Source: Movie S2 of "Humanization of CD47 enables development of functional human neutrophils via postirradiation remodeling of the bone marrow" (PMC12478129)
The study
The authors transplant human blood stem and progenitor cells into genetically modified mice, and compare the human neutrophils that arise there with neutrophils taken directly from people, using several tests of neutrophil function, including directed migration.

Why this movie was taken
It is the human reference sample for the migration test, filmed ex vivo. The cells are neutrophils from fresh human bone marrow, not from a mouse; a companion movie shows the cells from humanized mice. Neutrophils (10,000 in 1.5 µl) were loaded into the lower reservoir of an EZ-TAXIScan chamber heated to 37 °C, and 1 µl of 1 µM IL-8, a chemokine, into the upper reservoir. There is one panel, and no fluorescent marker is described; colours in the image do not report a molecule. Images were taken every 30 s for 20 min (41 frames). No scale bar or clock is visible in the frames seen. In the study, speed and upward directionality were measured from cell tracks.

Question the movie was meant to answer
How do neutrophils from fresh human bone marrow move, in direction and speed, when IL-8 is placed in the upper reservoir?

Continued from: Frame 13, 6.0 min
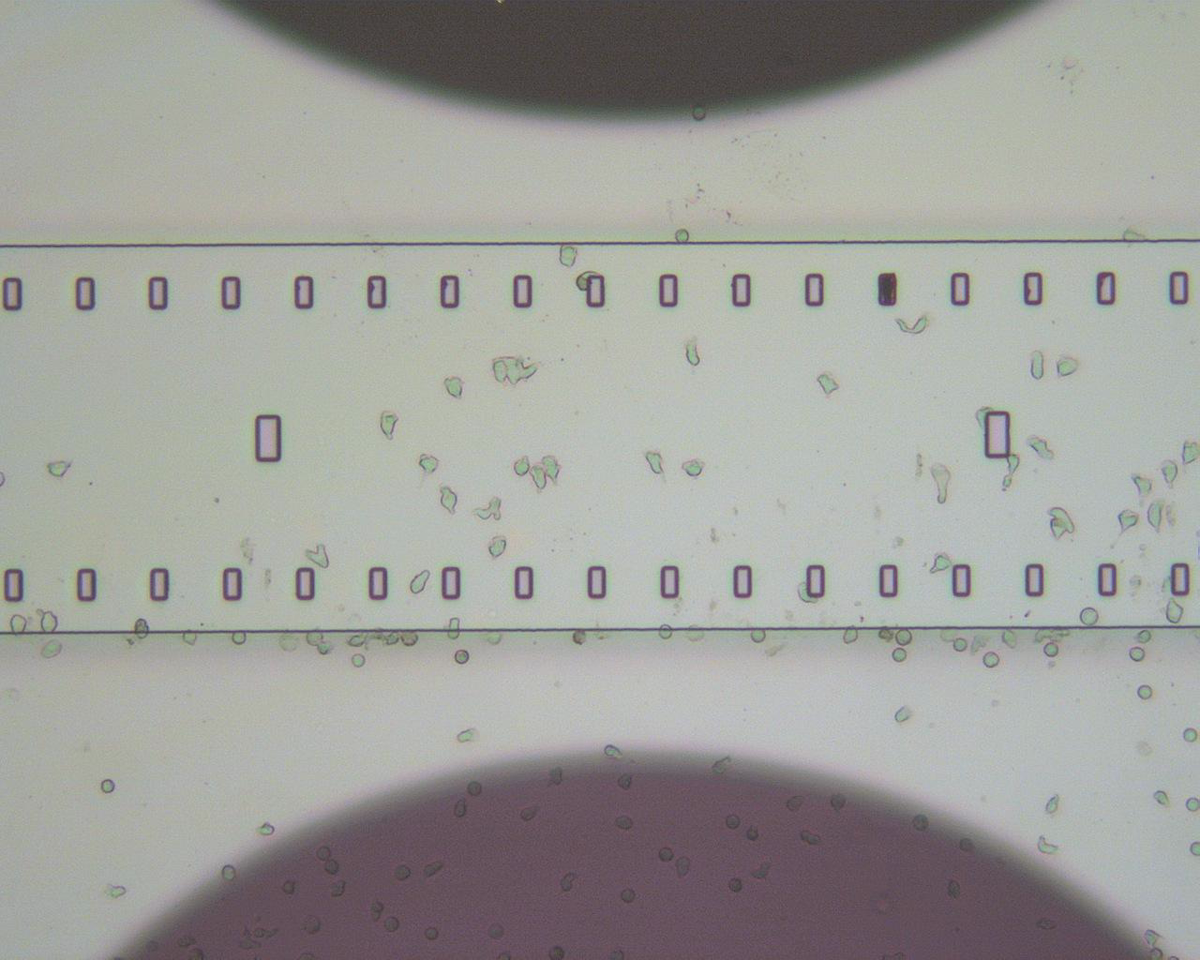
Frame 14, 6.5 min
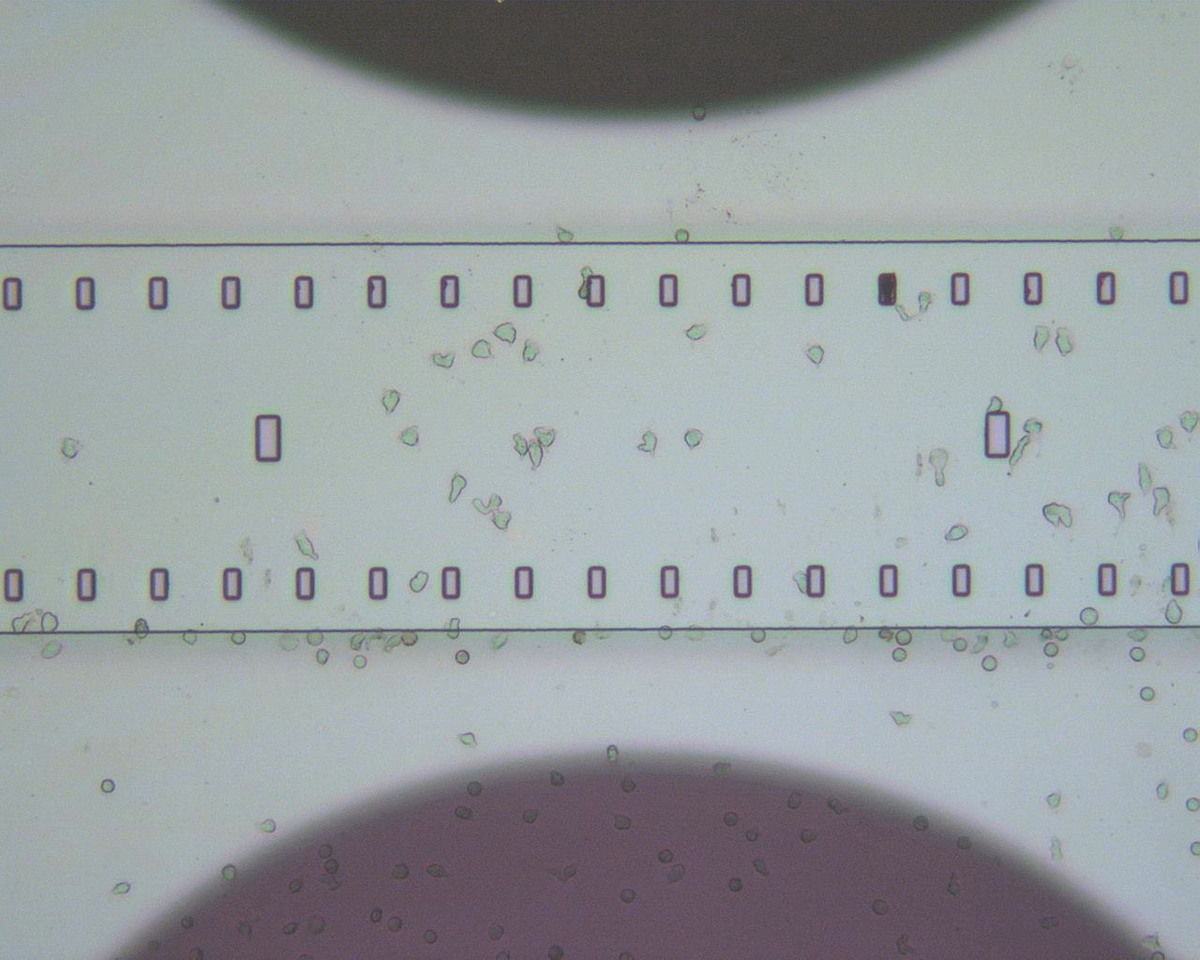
Human marrow neutrophils that had met mid-migration now part and keep climbing, so contact neither binds nor halts them. The upper cluster separates into three cells, gaining roughly one to three round-cell diameters in 30 s. A lower trio stays in contact and climbs about one to two. Quick separation favours chance crowding over lasting clustering, without excluding LTB4 relay.

The original follower crosses the upper lip. Its former leader stays beside the post but has elongated along the gradient, so its rounding did not end its ability to polarise.

Steering still varies. The broadside cell near the upper posts gathers its body into one arm, leaving a thin strand to the other, probably as one front wins. Lower down, two neutrophils pressed together, one of them dark and granular, gain little height, while a neighbour that has just cleared the lower posts covers over two diameters.

No clear new entry occurs, and most lip cells remain round, consistent with a less responsive remainder.

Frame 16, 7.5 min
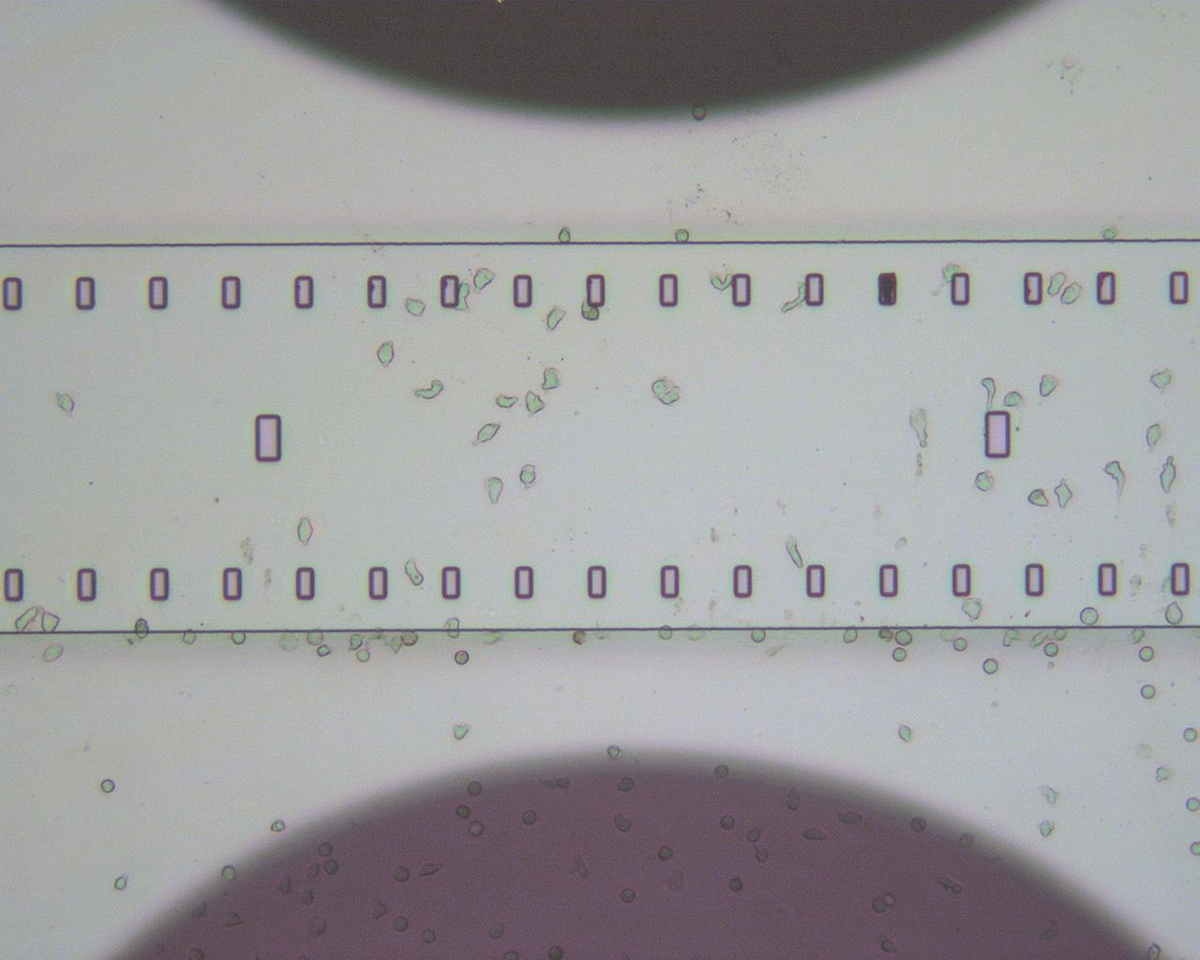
Human marrow neutrophils hold a steady chemotactic pace through contact: most mid-terrace cells climb about three to four round-cell diameters in a minute, within the 25-35 µm/min range. The lower trio has climbed and separated, while two neighbours have just met, further supporting chance encounters over lasting clustering. The dark, granular cell and its partner have come slightly apart but stay side by side, so some contacts last longer.

Steering errors resolve at different costs. The broadside cell near the upper posts commits to one arm and climbs, whereas a U-shaped cell lower down gains little height before regaining a broad front and tapered tail.

The former leader slips back beneath its post and rounds up, so its elongation did not restore chemotaxis; lost front-rear polarity or adhesion to the post could explain this. The two arrivals beyond the upper lip hardly advance, perhaps because the gradient flattens or receptors saturate there.

One neutrophil has probably entered from the lip, but most there remain round.

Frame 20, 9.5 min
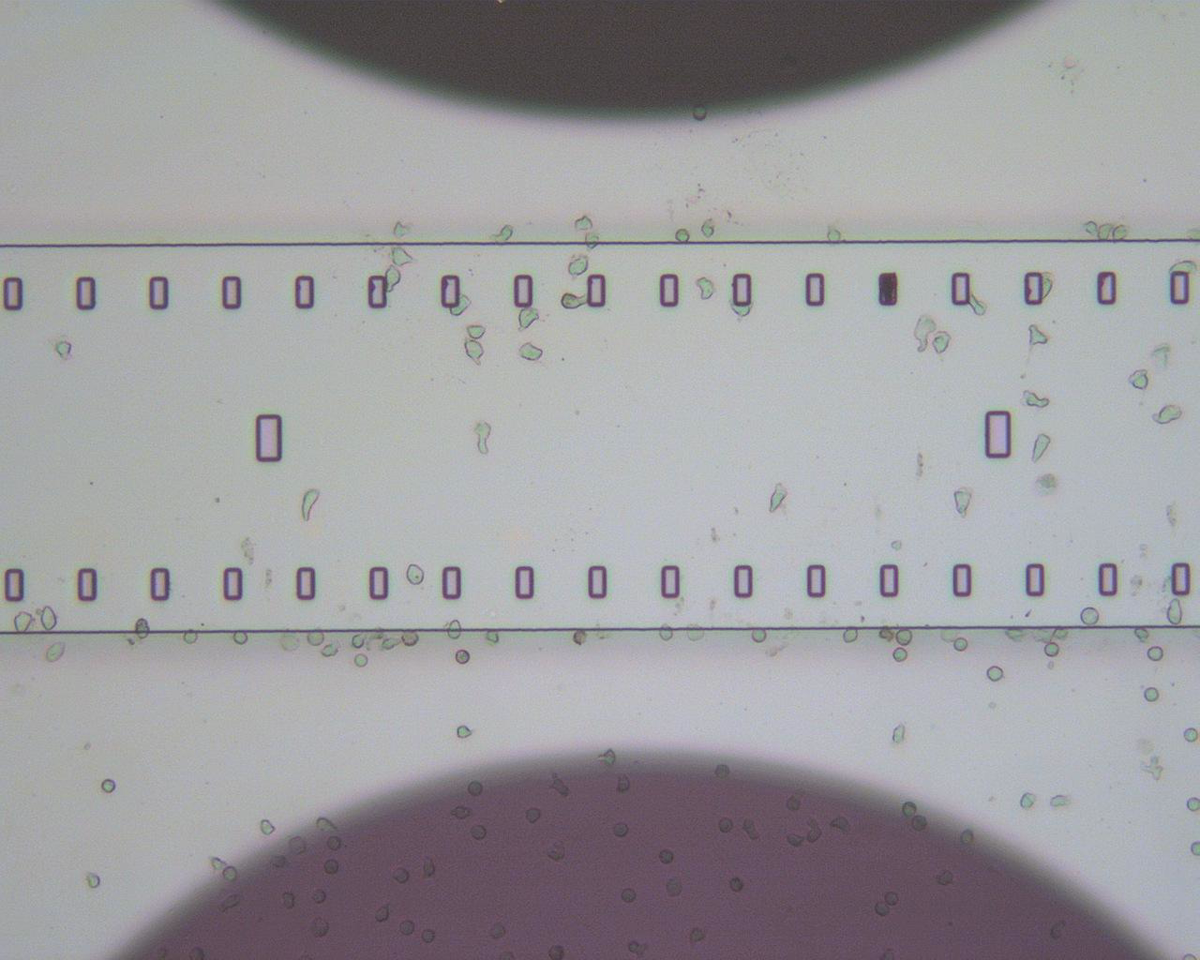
Human marrow neutrophils are now collecting on the IL-8 side: about nine rest just over the upper lip, up from three, while mid-terrace thins. Most stop within about one cell diameter of the edge, so the directional cue may fade there; loss of the terrace's confinement could also slow them.

Pace is sustained but uneven. A neutrophil starting near the lower lip climbs about eight round-cell diameters in two minutes (roughly 30-40 µm/min), and a broad, pale cell over six, always with its tail trailing. Others gain only two to four, and one elongated cell beside a lower post rounds up almost in place.

Progress can reverse. The once-broadside neutrophil passes an upper post, stretches into a thin strand, then draws its body back below it; competing fronts or recoil from an anchored rear could explain this. The former leader hangs below its own post, its tail still held there.

The dark, granular cell lower down joins its partner again. The partner pulls free and climbs, while the granular cell flattens, loses its crisp outline and stalls, so parting can leave one cell behind.

Little new entry occurs, and most lower-lip cells remain round.

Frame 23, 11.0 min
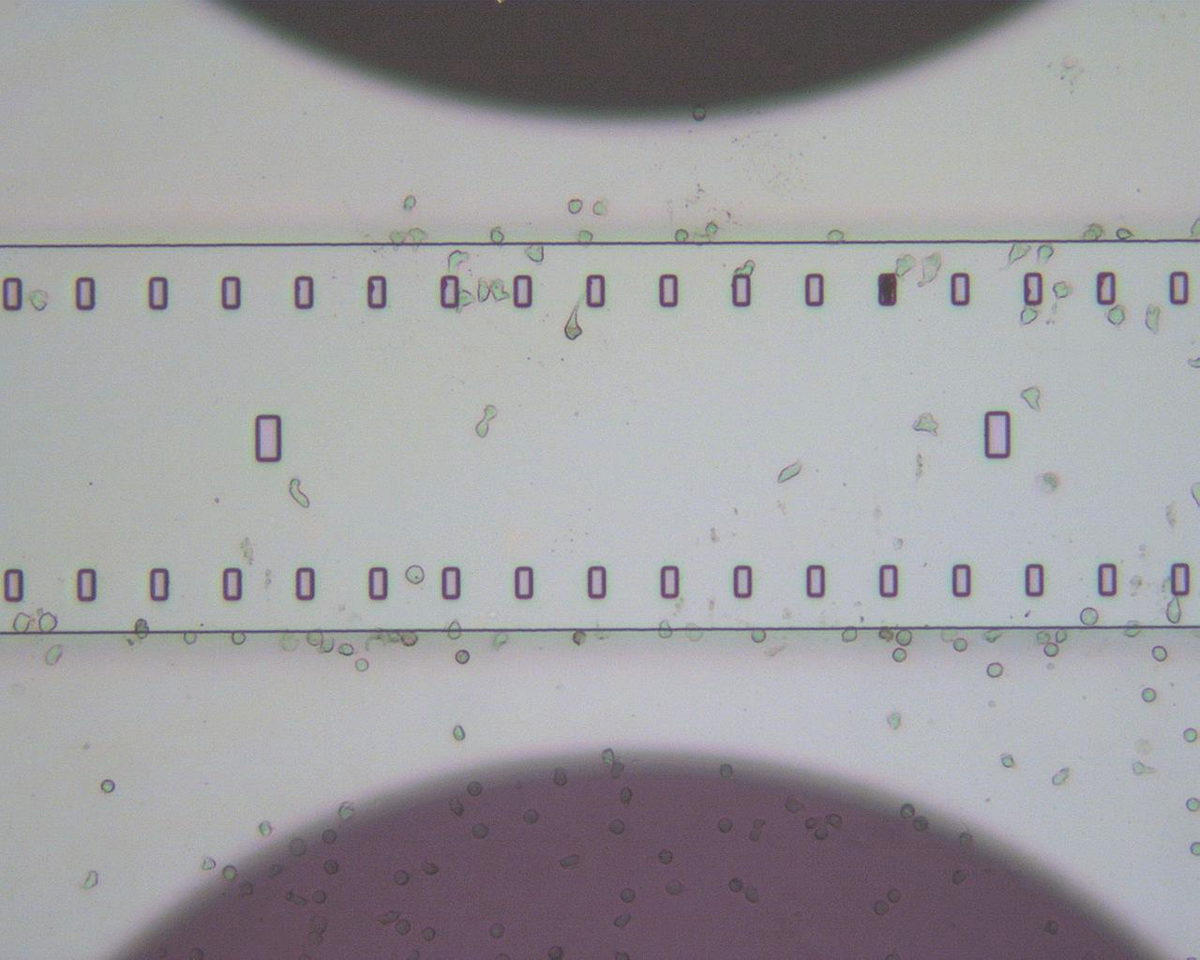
Human marrow neutrophils are still steering toward IL-8, but with few new entrants the mid-terrace keeps thinning. The fastest climb about five round-cell diameters in 90 s, roughly 27-35 µm/min. Meanwhile, three isolated cells at similar heights gain only about one or two as they bend, pinch into a dumbbell or turn oblique. Such unequal progress argues against simple loss of the gradient; unstable front-rear polarity probably wastes motility.

Reversals have different outcomes. The neutrophil that had drawn back below its upper post frees itself, regains a broad front and reaches the upper lip. The former leader, stranded at its own post, retreats instead: its dark, granular body now leads away from IL-8 while a thin tail stretches back toward the post. Continued displacement makes recoil alone less likely and suggests reversed polarity.

A touching pair climbs about four diameters while staying in contact, so contact does not prevent sustained chemotaxis.

Three cells have moved a few diameters past the upper lip. They look rounded and advance slowly, compatible with a weak cue or lost confinement. Most lower-lip cells remain round.

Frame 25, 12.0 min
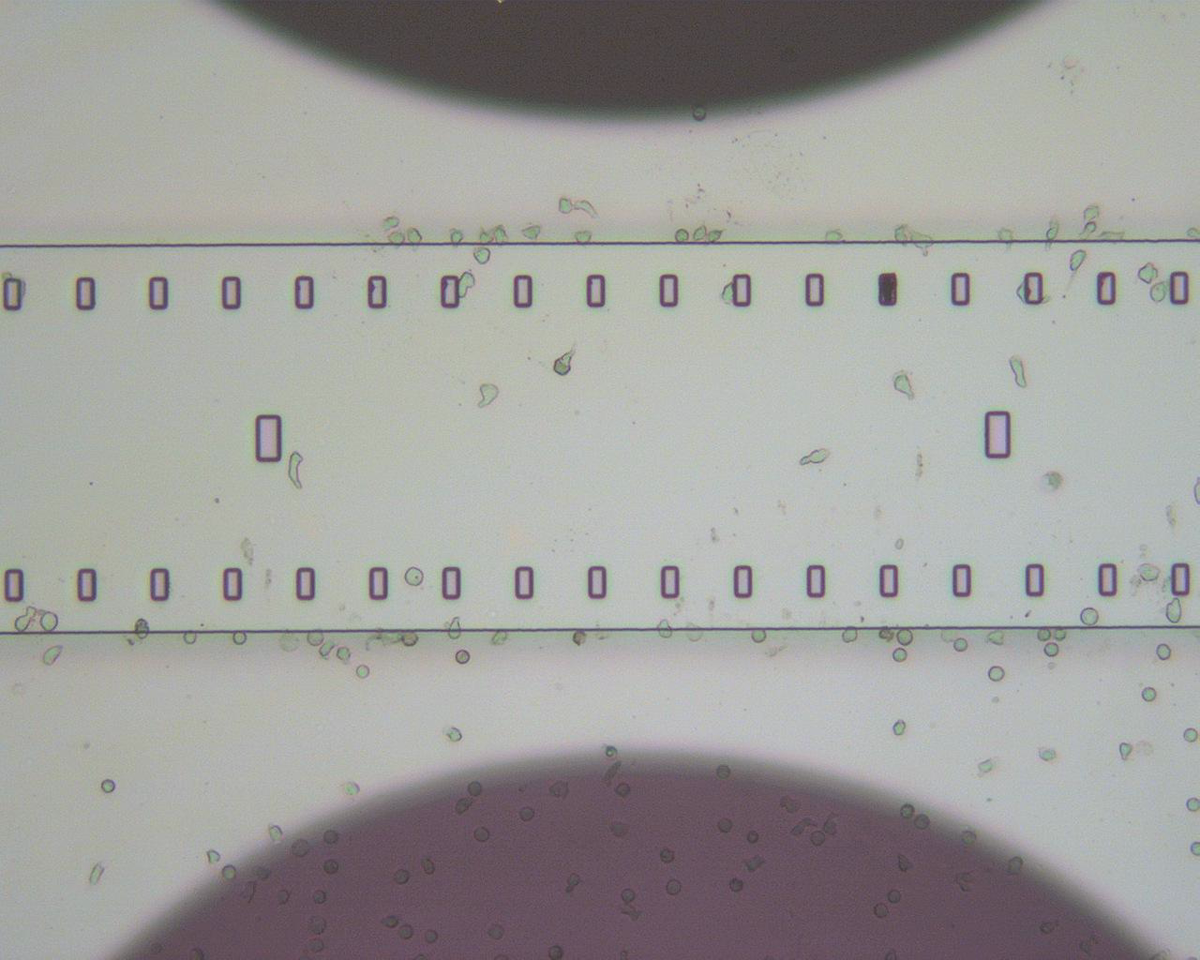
Human marrow neutrophils are finishing the climb: about twenty now sit at or just beyond the upper lip, up from about thirteen, as the cluster around the upper posts empties. One that had passed the lip edges back toward it, further evidence that the cue there is weak or that lost confinement disrupts steering.

The stranded cell's reversal persists. Its body moves another two to three round-cell diameters away from IL-8 with a shortening tail behind, so recoil now seems unlikely. Locked polarity or desensitised receptors could explain it, while nearby cells still climb.

The dumbbell cell regains a broad front but gains under two diameters; the oblique cell travels mostly sideways. A cell with a forked front settles on one axis and climbs over two.

One neutrophil leaves the lower lip and climbs three to four diameters, showing that recruitment can still occur late. In the reservoir, two irregular cells creep slightly toward IL-8 while round neighbours stay put, so activation there is not always undirected.

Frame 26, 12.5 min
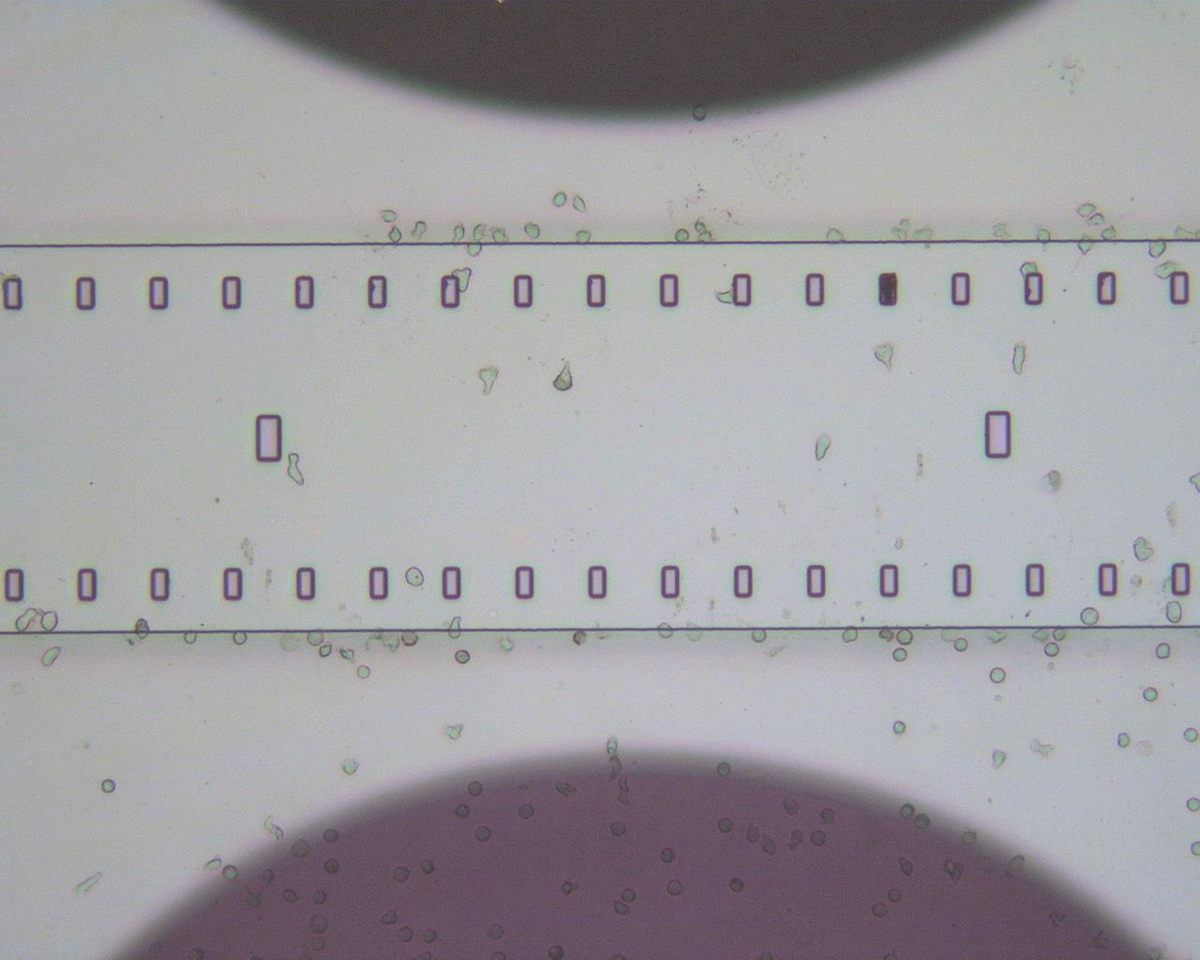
Human marrow neutrophils still correct their axis toward IL-8, so the gradient probably persists although few cells remain mid-terrace. The oblique cell turns upright and edges upward by less than one round-cell diameter, showing that realignment precedes progress. Another nearby climbs about two diameters while veering sideways, and a broad, lobed neutrophil clears the lower posts by nearly two, so late climbers still advance.

The stranded cell moves about one more diameter away from IL-8, its tail still pointing upward. Because another cell at nearly the same height climbs about one diameter, a cell-specific polarity or receptor fault is likelier than a local loss of cue. A bent cell lower down reshapes almost in place.

Near the upper posts, several neutrophils approach or cross the lip. The stretched cells beyond it become rounder, consistent with fading polarity there. One previously round lower-lip cell flattens without entering, so activation need not produce immediate migration. In the reservoir, a teardrop cell rounds up, again suggesting transient activation.

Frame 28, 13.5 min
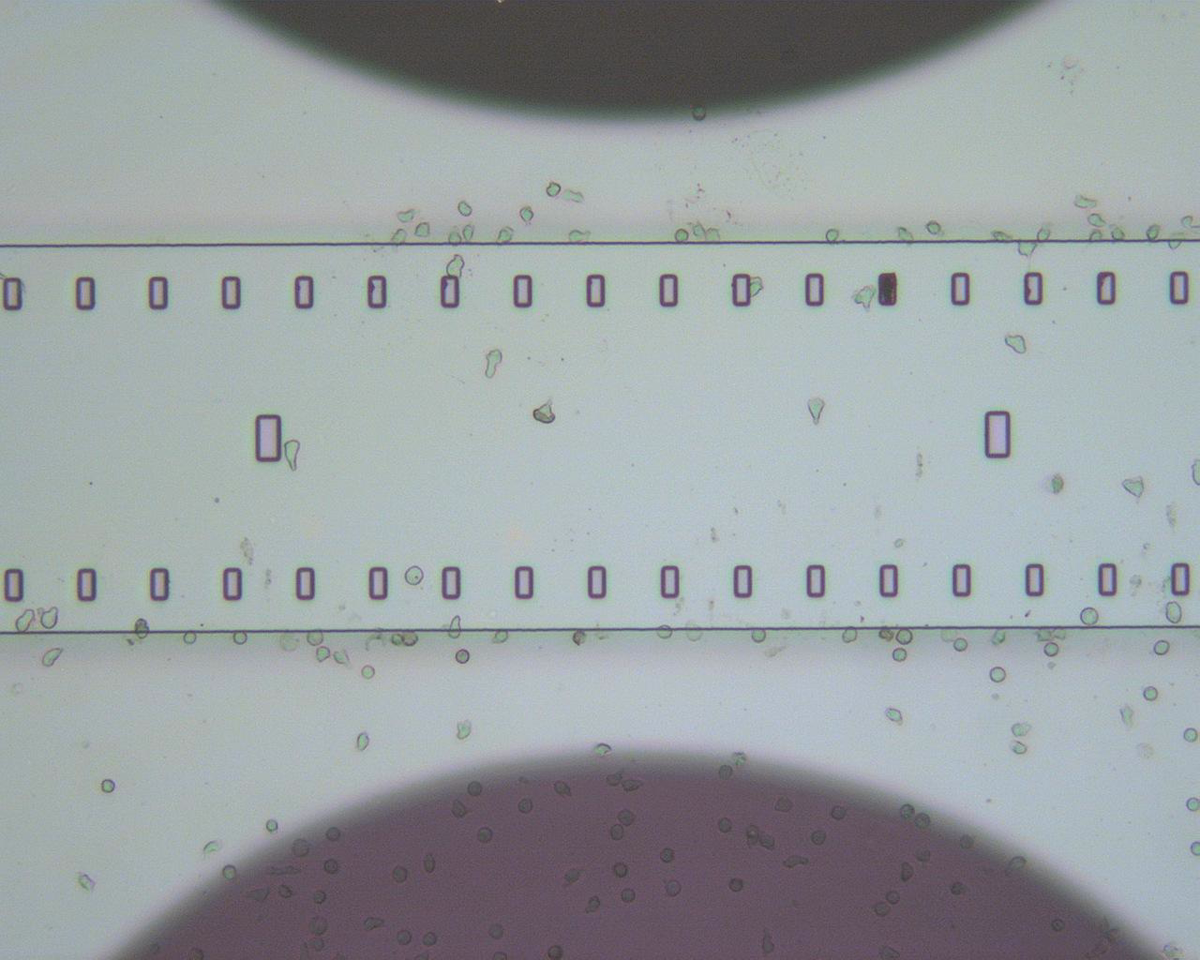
Human marrow neutrophils still find their way to IL-8, including around obstacles, though few remain mid-terrace. A neutrophil pressed beside an upper post passes beneath it and turns up along the other side, so contact does not necessarily trap a cell.

Pace is still uneven. The lobed late climber and another cell near the upper posts each climb about four round-cell diameters in a minute (roughly 40 µm/min). The once-oblique cell, now upright with a broad front and tapered tail, covers over two and a half, so realignment does restore its progress, while three others gain only about one. The stranded cell continues away from IL-8 by about two diameters, further supporting a cell-specific fault in polarity or sensing.

Several neutrophils creep about one diameter farther beyond the upper lip, so motility there is reduced rather than abolished.

No clear new entry occurs, but two previously round reservoir cells change shape and creep one to two diameters toward IL-8. This suggests a weak cue reaches them, although spontaneous crawling remains possible.

